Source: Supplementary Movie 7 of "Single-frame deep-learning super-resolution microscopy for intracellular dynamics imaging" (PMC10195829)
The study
The authors train neural networks to turn one diffraction-limited fluorescence image into a super-resolution image (SFSRM), and apply this to fast imaging of organelles in live cells.

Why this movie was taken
It is a two-colour live-cell demonstration. Human Beas2B cells express EGFP-Sec61β (green, endoplasmic reticulum, ER) and Tomm20-mCherry (magenta, mitochondria). They were imaged on a Zeiss Elyra 7 in HILO mode at 100 Hz for 5000 time points, at 15 W/cm2. The file opens with a title card and includes captioned close-up footage. In the last frame two panels show the same field: the left, coarse and noisy, is apparently the raw wide-field image, and the right, sharper, the SFSRM reconstruction (the panels are not labelled in the frames seen). The right panel is computed by a network, so fine detail is inferred. A clock in seconds is printed; it may restart between clips, and playback speed is not stated. Scale bar in the last frame 1 µm. On-screen captions are the authors' interpretation.

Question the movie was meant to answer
How do the ER and mitochondria move and change shape relative to each other over short times, and what can be seen in each panel?

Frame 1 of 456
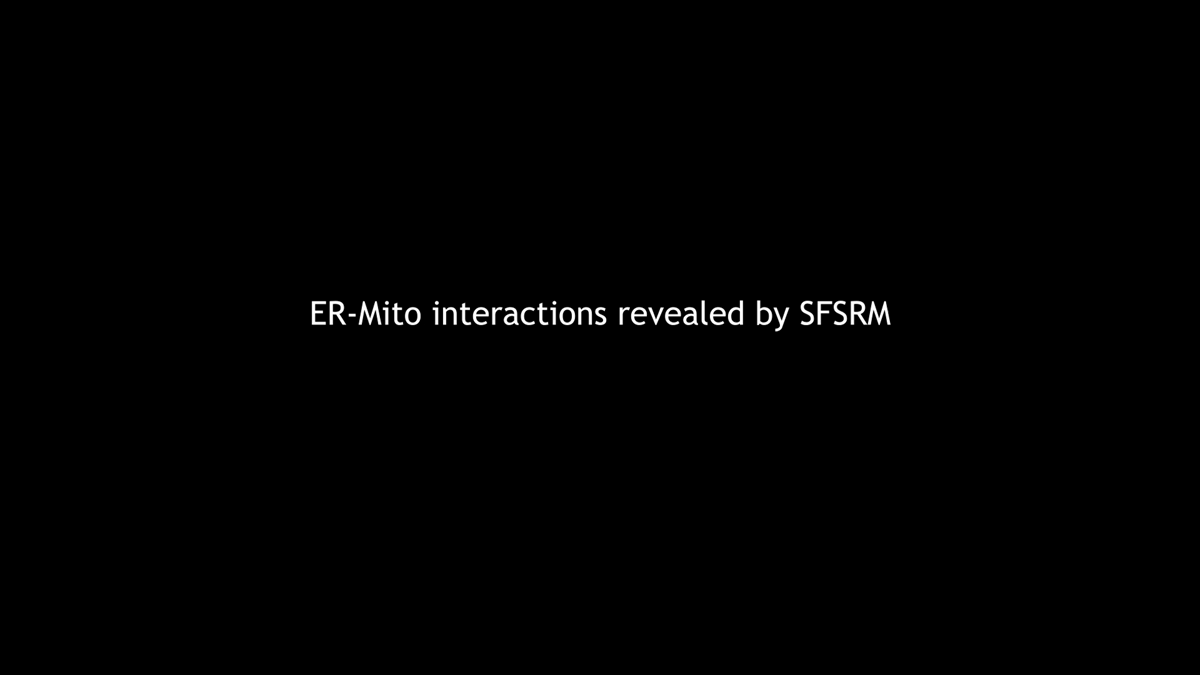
The system is the shared territory of two organelles in a living human bronchial epithelial cell (Beas2B). The ER is one continuous membrane of sheets and tubules, marked here by EGFP-Sec61β, a tail-anchored subunit of the translocon. The mitochondria are outlined by Tomm20-mCherry, an import receptor in their outer membrane. From other work, ER tubules are drawn out by microtubule motors and by hitching to moving organelles, joined into three-way junctions by atlastin, and curved by reticulons. Mitochondria travel on the same microtubules, fuse through mitofusins and OPA1, and divide through Drp1, often where an ER tubule wraps and pre-constricts them. Protein tethers hold the two membranes roughly 10–30 nm apart, where calcium and lipids pass between them.

Imaging at 100 Hz should catch tubule growth, retraction and jitter alongside slower mitochondrial bending, and so show whether the two move together. Neither label reports tethering or calcium transfer, and even the reconstruction is unlikely to resolve a contact gap, so overlap will mean proximity and only lasting co-movement will suggest attachment.

No cell is visible yet: this is the title card, and its "ER-Mito interactions" is the authors' claim, so the organelles' starting state remains unknown.

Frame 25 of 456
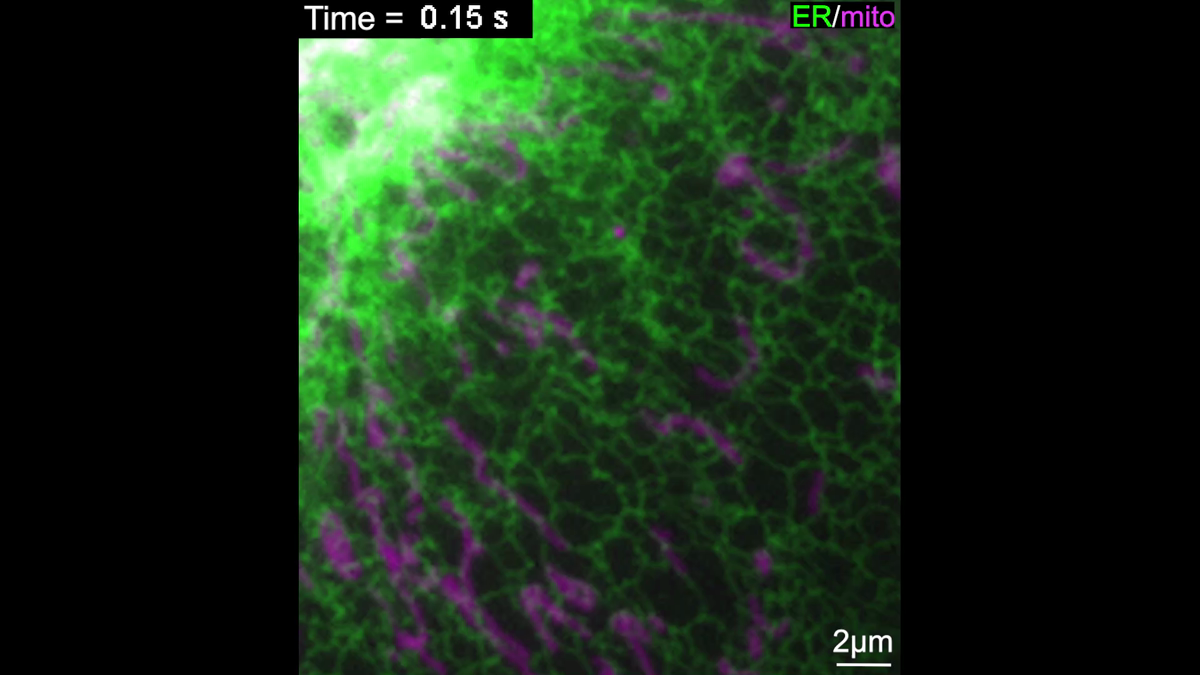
The cell arranges its ER by region: dense membrane in what is probably the thick perinuclear zone gives way, across the thin periphery, to an open network of Sec61β-positive tubules joined at three-way junctions, with meshes about 1–2 µm wide. In other cells, the dense part holds sheets and packed tubules where much protein synthesis occurs, while the thin network carries ER membrane to distant organelles. Near the centre, cell thickness and saturated signal blend the two labels, so the pale overlap there is not evidence of contact.

Most mitochondria are separate threads, up to about 6 µm long, with a few short or rounded ones, so the population is neither fully fused nor fragmented. Many run roughly parallel away from the dense zone, probably along microtubules, while others are hooked, one ending in a swollen body. Peripheral mitochondria lie across several ER meshes, giving tubules many places to touch them. This is the first view of the cell, at 0.15 s, so movement cannot yet be judged.

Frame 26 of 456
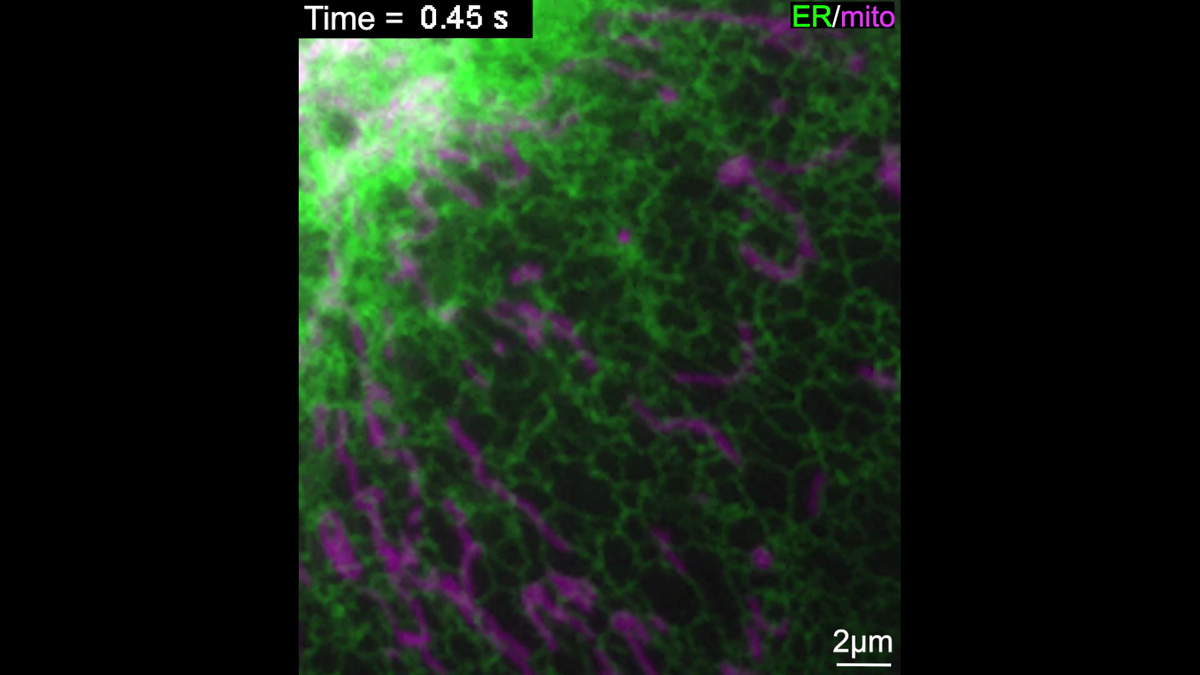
Individual mitochondria are being pulled and reoriented while much of the peripheral ER lattice keeps its layout, so over this 0.3 s there is no sweeping flow of the cytoplasm. The J-shaped mitochondrion in the mid-periphery opens its hook: its free end shifts roughly 0.8 µm toward the cell interior and the arm straightens, with little change in total length, so it is unbending rather than growing or fusing. Its neighbour also straightens at the inner end, and a short mitochondrion nearer the perinuclear zone turns from oblique to nearly horizontal.

By the printed clock, that tip moves at about 2–3 µm/s, faster than most reported mitochondrial transport. A microtubule motor pulling one end, plus elastic release of the bent thread, is a plausible guess.

A small Tomm20 punctum moves about 0.3 µm, and a dense ER patch beside it seems to shift similarly. This hints at linked movement, but one step cannot establish tethering.

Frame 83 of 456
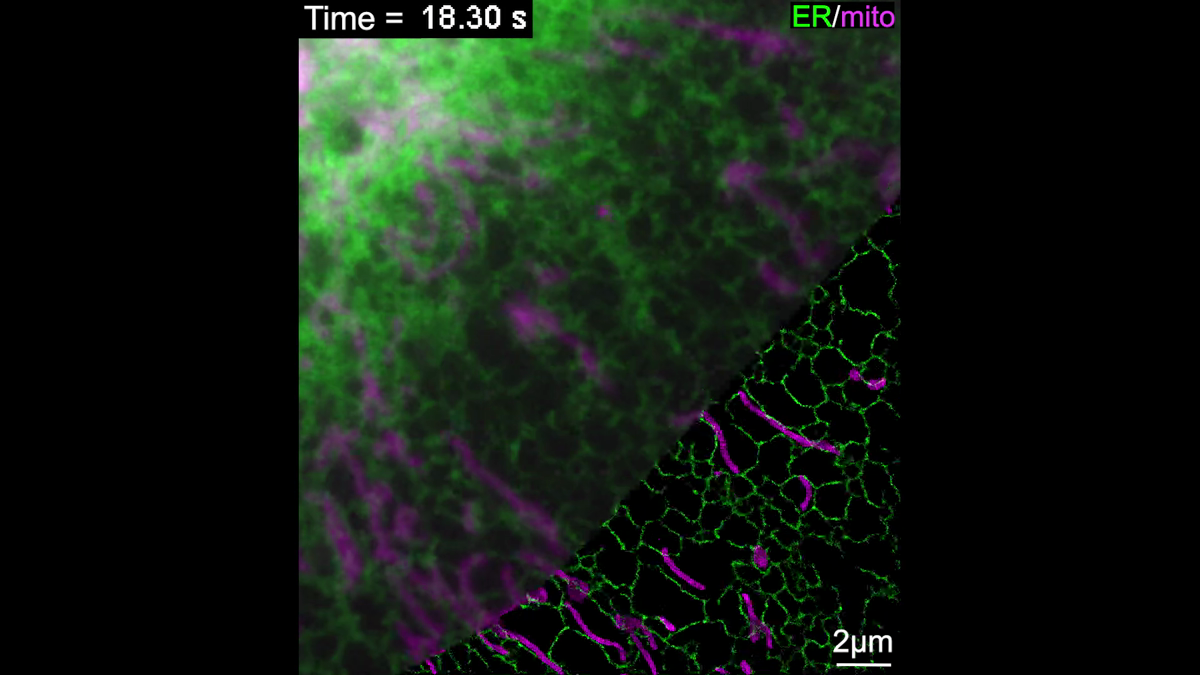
The cell divides two mitochondria in these 18 s and may join two others. Near the outer edge, a short two-lobed mitochondrion crossed by ER still has touching lobes at 1.95 s and is two bodies by 2.55 s, which then stay apart. The hooked mitochondrion loses its short arm at the bend between about 10 and 11 s; both pieces remain sharp, so fission fits better than lost focus. Near the perinuclear ER, a wavy thread curls into a loop and by 15 s forms one arc with a neighbouring thread: end-to-end fusion, or overlap in a thick region.

The L-shaped mitochondrion branches as it travels. From about 2.6 s a new process grows outward from its bend at roughly 1 µm/s, leaving the old arm as a side stub, and the body then follows outward by about 3 µm, probably along microtubules.

The small Tomm20 punctum drifts outward until 16 s, then runs back inward about 4 µm in under 2 s without its dense ER patch, weakening the earlier hint of attachment. Its fastest step, 1.8 µm between images 0.3 s apart, is quick for motor transport.

Peripheral ER keeps its polygonal mesh, drawn by the newly revealed reconstruction, where broken tubules may be inference gaps.

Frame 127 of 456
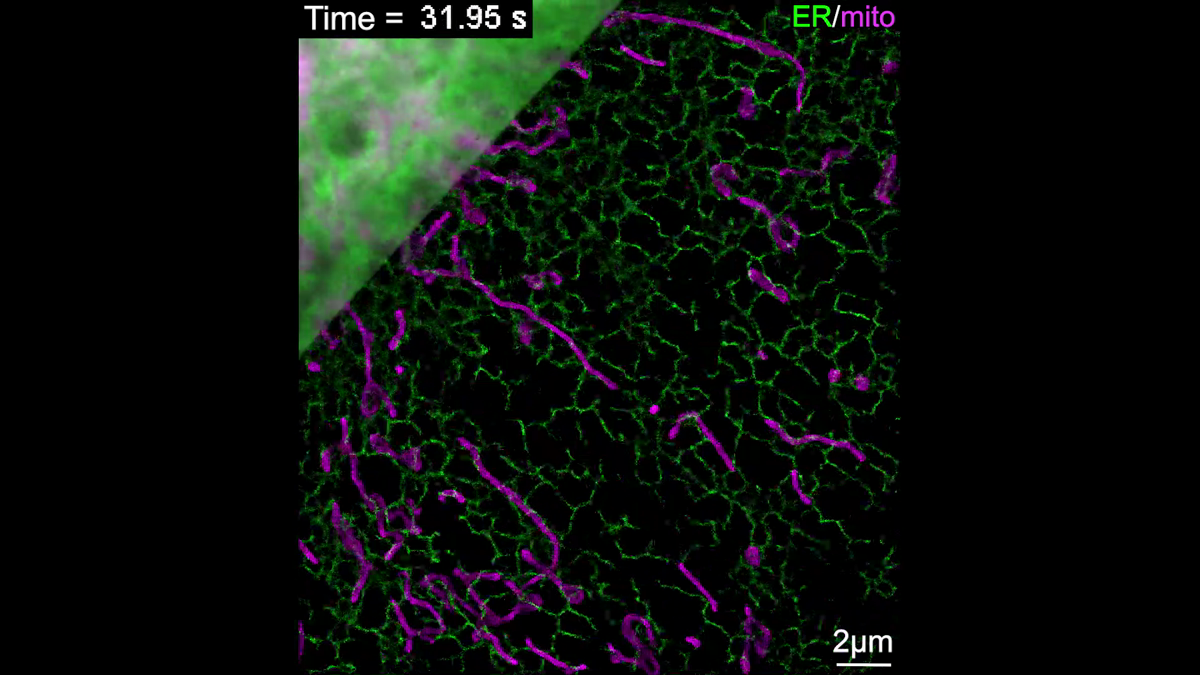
A mitochondrion beside the perinuclear ER is extending a thin tubule from its swollen inner end. The process appears by about 21 s and advances nearly 3 µm inward, reaching the looped mitochondria by about 24 s while the outer tip barely moves. The swelling shrinks to a side bulge, so stored or coiled membrane is probably being drawn out. Elsewhere KIF5B pulls such dynamic tubules along microtubules (PMC7478960), but the inward direction here would also suit dynein; neither is labelled. The tubule then looks continuous with the loop, though fusion and crossing remain indistinguishable. The arc I suggested had formed by fusion seems to break into separate segments by 25 s, weakening that reading.

Farther out, a small Tomm20 body travels nearly 4 µm outward between 23.9 and 25.1 s, and an ER tubule ends on it at 24.5 s, so it may be carrying ER along. The two daughters near the outer edge touch again at about 28 s but are apart by 32 s, as separate organelles would.

Toward the outer edge, another thread curls its free tip into a loop by 31 s, and a gap appears beside its hooked head, possibly fission.

The reconstructed ER loses closed polygons late on, but fading signal could break inferred tubules as readily as real retraction.

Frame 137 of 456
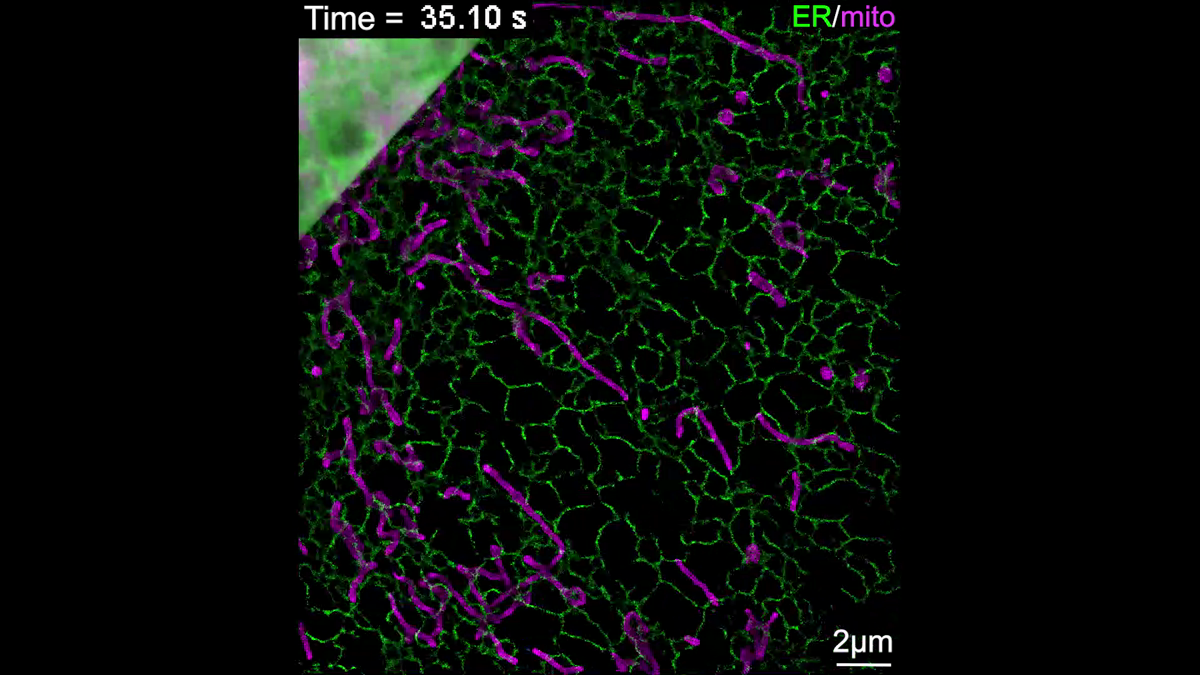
Mitochondria in the mid-periphery and near the perinuclear ER are testing contacts with one another. At the inner end of the long thread, the extended tubule stays joined to its short oblique neighbour until about 34.5 s, and a gap of about 0.5 µm shows at 35.1 s. One image cannot tell a broken contact from lost signal, so lasting fusion and a brief touch both stay open. The outer tip advances about 0.6 µm, and a stub alongside lengthens to about 1.5 µm, probably along microtubules.

Toward the outer edge, one oblong Tomm20 body gives way to two rounded bodies at about 34 s, with centres almost 1 µm apart by the end. Drp1-driven fission would fit, but the same body already looked like two at 29 s, so two touching mitochondria parting is at least as likely. The gap beside the hooked head also widens, strengthening the case for separation there.

Closed ER polygons reappear across the periphery within 3 s, so I now read their earlier loss mainly as reconstruction or focus dropout. Fine mesh newly revealed in the perinuclear zone is inferred and does not exclude sheets.

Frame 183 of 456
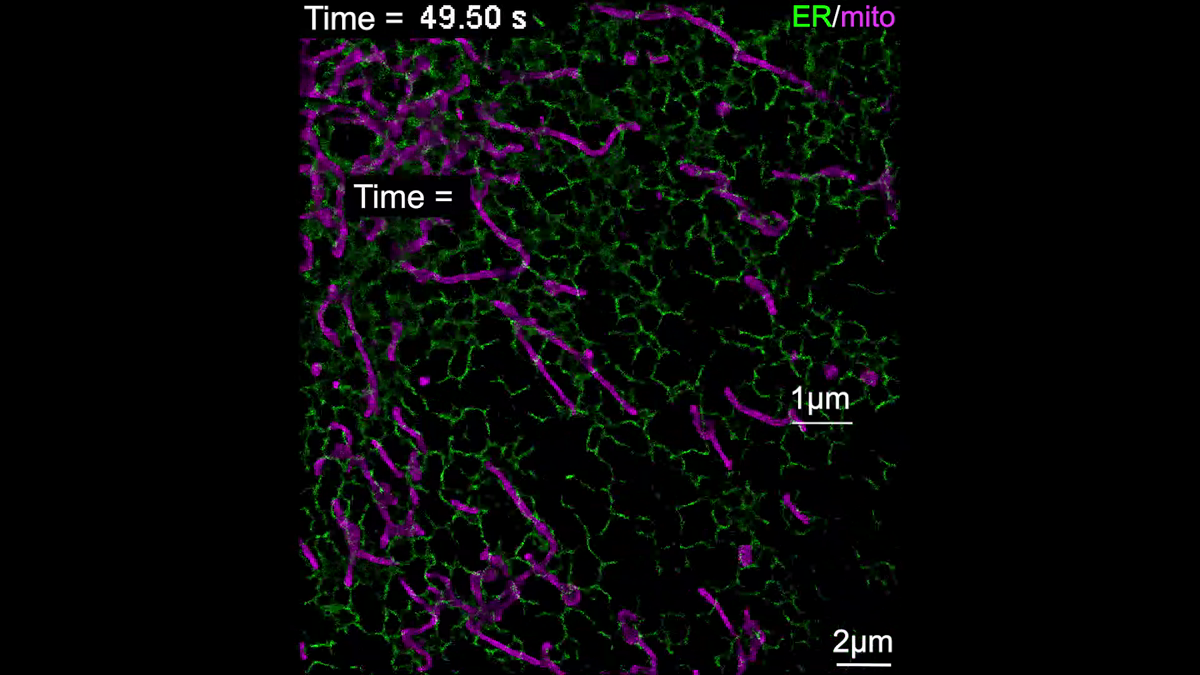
The cell's mitochondria are being divided and drawn out near the perinuclear ER. The long thread stays continuous, though kinked, until about 43 s. By 44.3 s it has parted into inner and outer pieces whose ends then move apart, the clearest fission candidate among these long threads, although Drp1 is unlabelled and an unseen overlap could have hidden an existing break. The stub beside the outer piece is drawn from under 1 µm at 45.5 s to nearly 4 µm by 49.5 s, about 0.7 µm/s, which suggests motor pulling and leaves the outer piece branched.

A small Tomm20 body meets the thread's outer end at about 37 s and stays beside it to the end, sliding along it, so it has docked; fusion is possible but not shown.

Another thread from the perinuclear cluster advances about 2 µm by 40 s, then stalls. Its tip meets the inner fragment at 49.5 s, but this touch is too new to call fusion. Nearby, a curled tip unfurls outward.

The perinuclear mitochondria prove densely interwoven around a round void, probably a vesicle or vacuole. The raw ER signal was dark there too, so the void is not invented by the network. The peripheral ER again shows broken polygons, consistent with the earlier signal dropout.

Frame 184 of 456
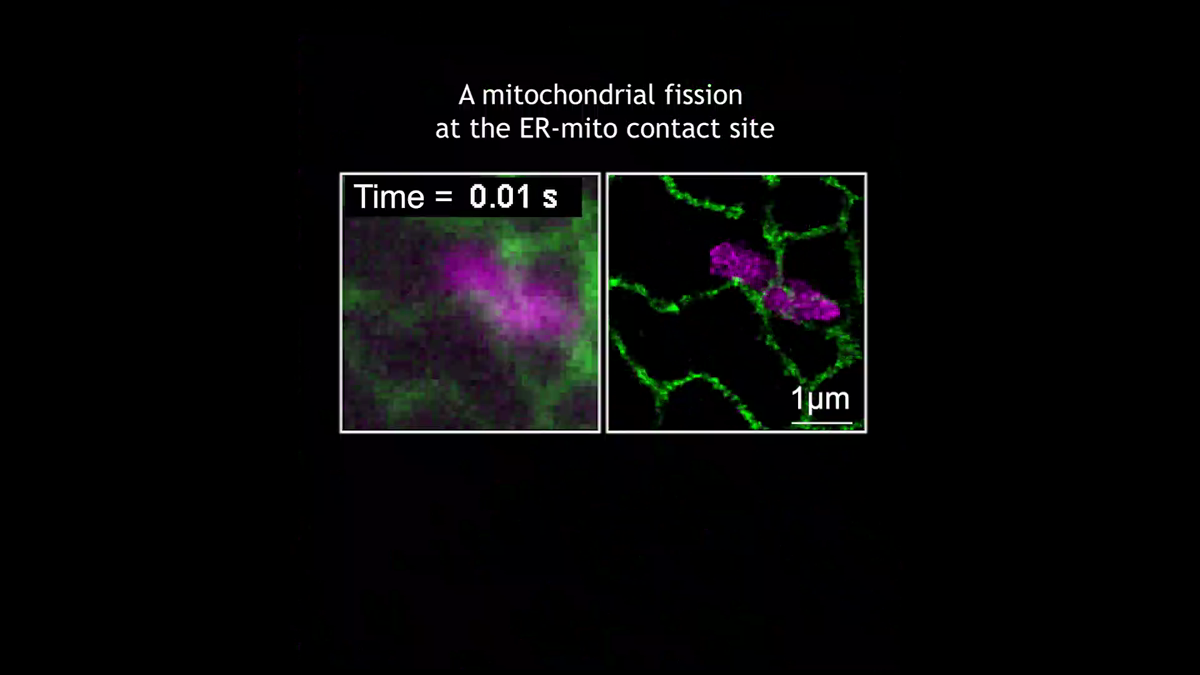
A short peripheral mitochondrion, about 2.6 µm long, sits where several ER tubules converge, and its two halves meet at a slightly offset waist crossed by ER. One tubule descends from a three-way junction onto the waist, while another meets the inner half and continues past it. The wide-field panel independently shows two Tomm20 lobes with Sec61β signal between them, so the crossing is not purely a network inference, though its fine outline is.

In other cells, an ER tubule wrapped around such a site helps actin, nucleated by INF2 and Spire1C (PMC4574297), narrow the mitochondrion until Drp1 can assemble and cut it. That may be starting here, but none of these proteins is labelled. ER passing above or below, or two mitochondria already touching end to end, would look similar.

This is the survey's opening seconds again at the full frame rate: the ER mesh and the two lobes match the short mitochondrion near the cell's outer edge, which the survey showed as two bodies by 2.55 s. The clip can therefore show how that separation came about, and whether the two halves were one mitochondrion to begin with.

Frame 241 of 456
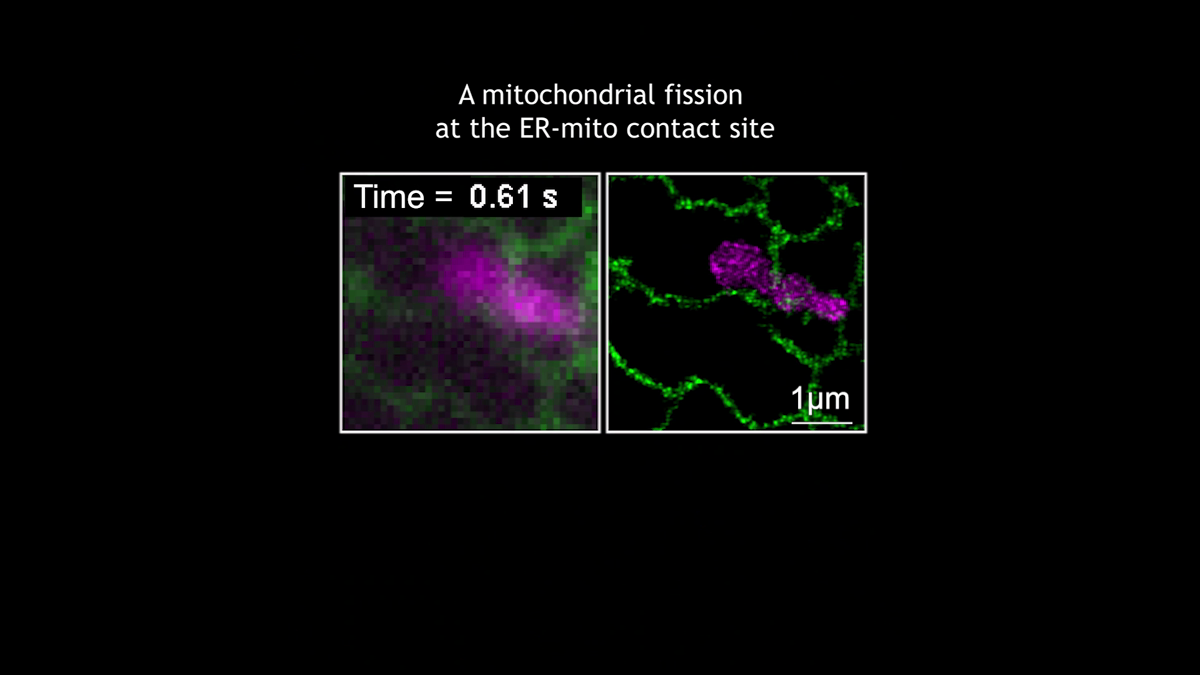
The mitochondrion has not divided in these 0.6 s: it remains held at the ER crossing, with its outer membrane apparently continuous. Its offset halves line up into one tapering body by about 0.3 s, and Tomm20 signal bridges the waist in both panels. This slightly favours one mitochondrion over two touching end to end, though neither panel could resolve a very thin gap.

The ER tubule from the three-way junction stays on the waist throughout, and the wide-field Sec61β patch beside it persists. Such steady position would suit a tether, but both organelles hardly move, so co-movement remains untested. The tubule leaving the other side seems broken at the end, probably inference dropout, since it has flickered before.

The inner half looks swollen at 0.61 s, but its width also jumped and recovered moments earlier, so I do not read this as progressive constriction. In other cells, actin and Drp1 typically take seconds or longer to narrow and cut such a site.

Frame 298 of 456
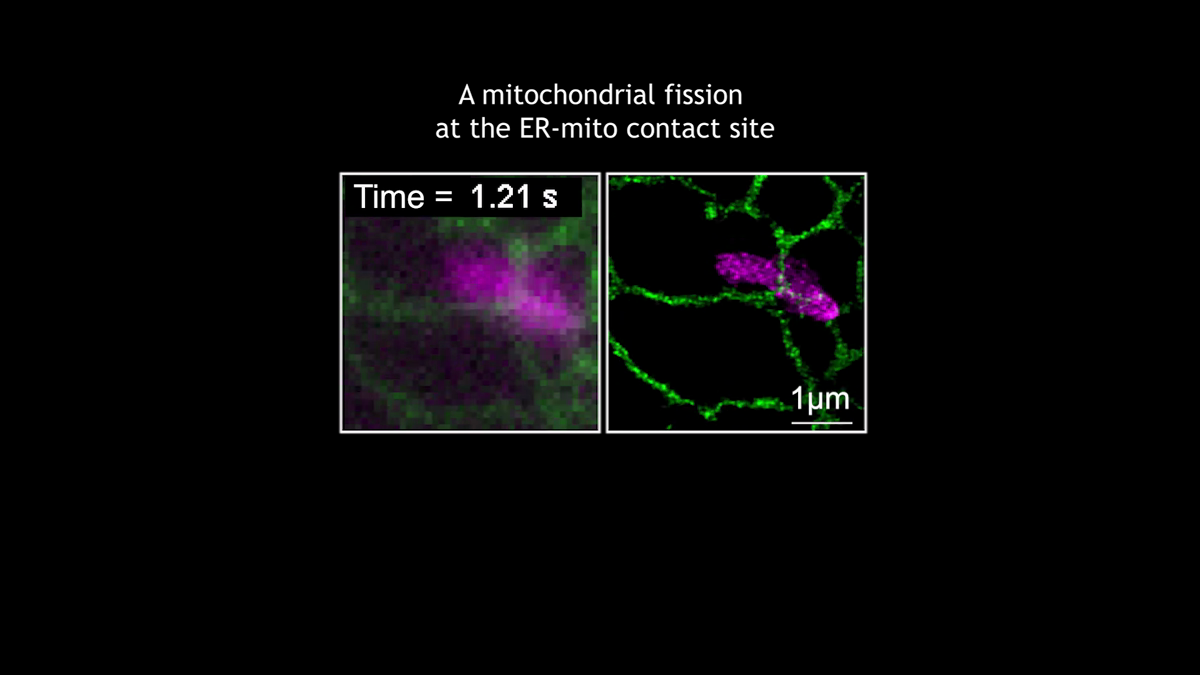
The mitochondrion nearly parts at the ER crossing, then closes up again, so fission has not been completed. By 0.72 s its inner half has rounded and shifted away by roughly 0.2 µm, and Tomm20 signal drops out at the waist where ER tubules meet. The wide-field panel also shows two more distinct lobes then, which supports real narrowing or tilting. A faint Tomm20 bridge shows at 0.81 s, and by 1.1–1.2 s the halves form one body again.

Division and refusion within half a second seems unlikely. More likely a thin neck persisted below detection, or two touching mitochondria rocked apart. The rounding I dismissed at 0.61 s did accompany this narrowing, but it reversed, so it was not steady constriction.

The descending ER tubule stays at the waist while the inner half moves, which suits a flexible hinge or tether without proving one. The inner-side tubule breaks and returns unbroken by 1.21 s, supporting dropout. Actin and Drp1 remain plausible but unlabelled.

